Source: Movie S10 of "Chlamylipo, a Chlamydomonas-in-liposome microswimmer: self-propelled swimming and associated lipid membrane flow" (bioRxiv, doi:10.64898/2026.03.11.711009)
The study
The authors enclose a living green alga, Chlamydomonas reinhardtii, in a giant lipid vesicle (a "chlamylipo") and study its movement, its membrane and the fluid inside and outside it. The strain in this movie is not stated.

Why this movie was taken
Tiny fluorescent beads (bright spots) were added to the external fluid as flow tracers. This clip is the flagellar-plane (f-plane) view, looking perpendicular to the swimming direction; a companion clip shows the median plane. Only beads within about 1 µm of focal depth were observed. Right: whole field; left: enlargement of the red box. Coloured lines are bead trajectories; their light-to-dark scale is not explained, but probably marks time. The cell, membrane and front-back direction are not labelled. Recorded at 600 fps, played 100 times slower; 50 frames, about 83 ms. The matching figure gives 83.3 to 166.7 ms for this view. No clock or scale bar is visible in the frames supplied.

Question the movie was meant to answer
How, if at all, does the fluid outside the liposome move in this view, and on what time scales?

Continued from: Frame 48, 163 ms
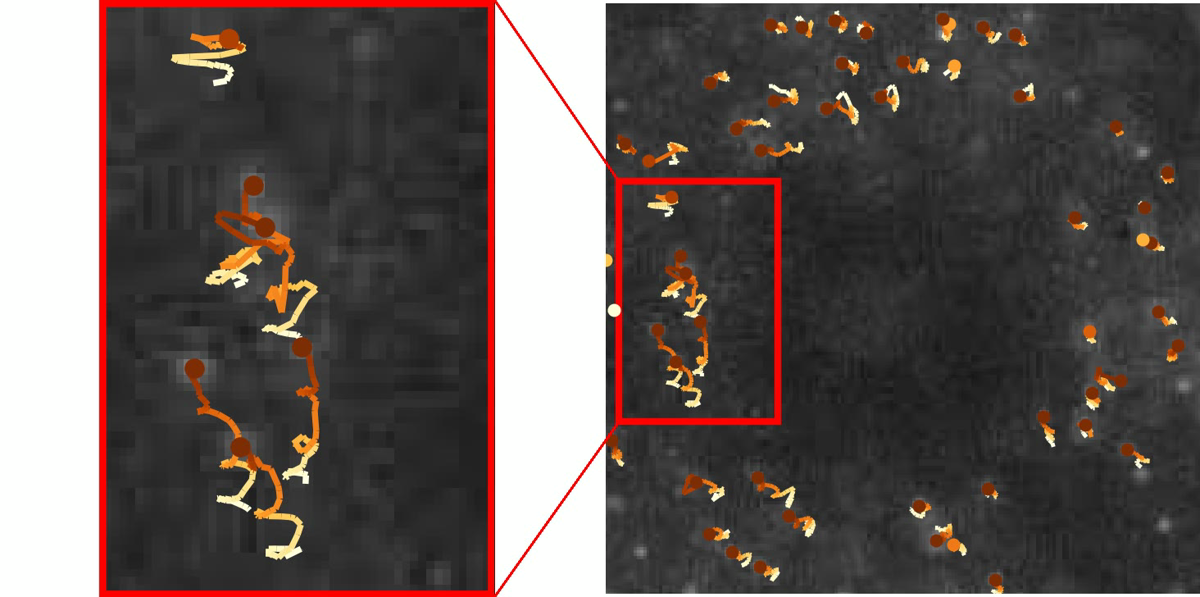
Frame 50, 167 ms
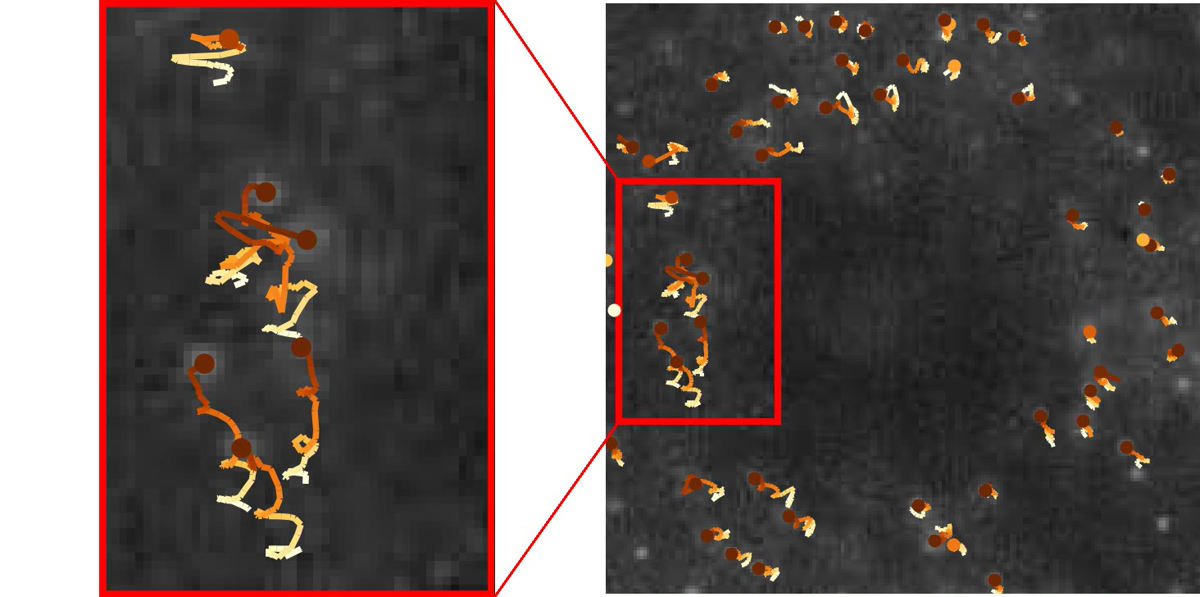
The upper boxed fluid is swinging back toward the vesicle, while the lower fluid has mostly paused after its third advance. The upper bead, which had been moving along the flank, now turns inward, and the third bead runs furthest inward, completing its wide swing. The outer lower bead edges inward, while the two inner ones barely move. The flank is again out of step along its length.

Several opposite-flank beads also edge inward, though barely beyond tracking noise. Inflow from both sides fits vesicle narrowing better than rocking alone.

The clip ends here with about three cycles near 40 Hz, fewer than the four or five I expected from free-cell beating. Outside fluid therefore moves on two time scales: to-and-fro swings of about 25 ms, and slower displacement that builds up beside the vesicle. Stroke-driven, non-reciprocal membrane motion probably links them, but flagella and membrane are unseen. The companion median-plane clip, which covers the 83 ms just before this one, shows fluid along the same flank running the opposite way, toward the foot. Steady bulk drift is therefore a poor explanation for the advance, and the advance is not a fixed stream either.

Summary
The living Chlamydomonas, sealed in its vesicle, can move outside fluid only by deforming, dragging or shifting the membrane. Because viscosity dominates, the beads report this forcing almost instantly. The external fluid oscillated beside the vesicle. Lower boxed fluid moved outward until about 92 to 97 ms, returned, then swung outward again to about 119 to 121 and 143 to 146 ms. These roughly 25 ms cycles suggest forcing near 40 Hz, presumably by the flagella; a one-second companion record of the same vesicle peaks at about 36 to 41 Hz. Upper boxed fluid turned later in the first two cycles, and other sectors often moved in different directions.

Returns did not retrace outward paths. Fluid along the lower flank advanced toward the top sector in pulses beginning near 104, 130 and 154 ms, building a staircase of displacement by 167 ms. Non-reciprocal membrane bulging and shear could produce this. The cell, flagella and membrane could not be seen here, so the link to the stroke is inferred; in another vesicle of the study the membrane is visibly pushed out at the front during beating.

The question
The outside fluid clearly moves, on two time scales: swings of about 25 ms, and slower displacement accumulating over the 83 ms clip. At 102 ms, the hooked tracks show reversal; 128 and 139 ms show repeated swings with advancing turning points; 167 ms shows the accumulated displacement, largest along the boxed flank. Elsewhere motion is smaller, with a shared slow drift toward the boxed side and top sector.

The companion records limit what the slow part can mean. In the 83 ms before this clip, fluid on the same flank ran the other way, and over one second the flow along the surface reverses repeatedly, at about 4 Hz. This clip therefore catches one limb of a slow swing, not a steady stream. Bulk drift or the vesicle's slow creep does not explain that reversal, although rocking could add to it. The movie does not establish the mechanism: one vesicle, without visible flagella or an immobile-cell control, cannot separate membrane bulging, shear and rocking.

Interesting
1. The rhythm is near 40 Hz, a little below the 44 to 61 Hz of free cells at room temperature (PMC10972011). Confinement may load the flagella, but another vesicle here beats at about 52 Hz, so enclosure alone is not enough; vesicle size, cell, temperature or light could matter. The period is well supported, its cause uncertain. Film flagella and beads together, before and after encapsulation and across vesicle sizes.

2. The slow flow reverses at about 4 Hz, with each limb built from beat-sized steps. Free cells roll at 1 to 2 Hz (PMC7617974), and a pattern with two-fold symmetry about the roll axis would repeat twice per turn, so cell rotation carrying the stroke plane past the focal plane is a likely guess. The reversal is well supported, its tie to rotation moderate. Track the eyespot or flagellar plane alongside the beads.

3. Upper boxed fluid lags the lower by roughly 5 to 8 ms at the beat frequency, clearest in the first two cycles, and motion is larger beside the boxed flank than the opposite one. Over one second the bead-poor centre creeps toward the boxed side, so that side is probably the front, where flagella push the membrane; a protrusion sweeping from front to side could give the lag. Confidence is moderate for the front, low for a travelling protrusion. Image labelled membrane and beads together, with immobile-flagella controls.

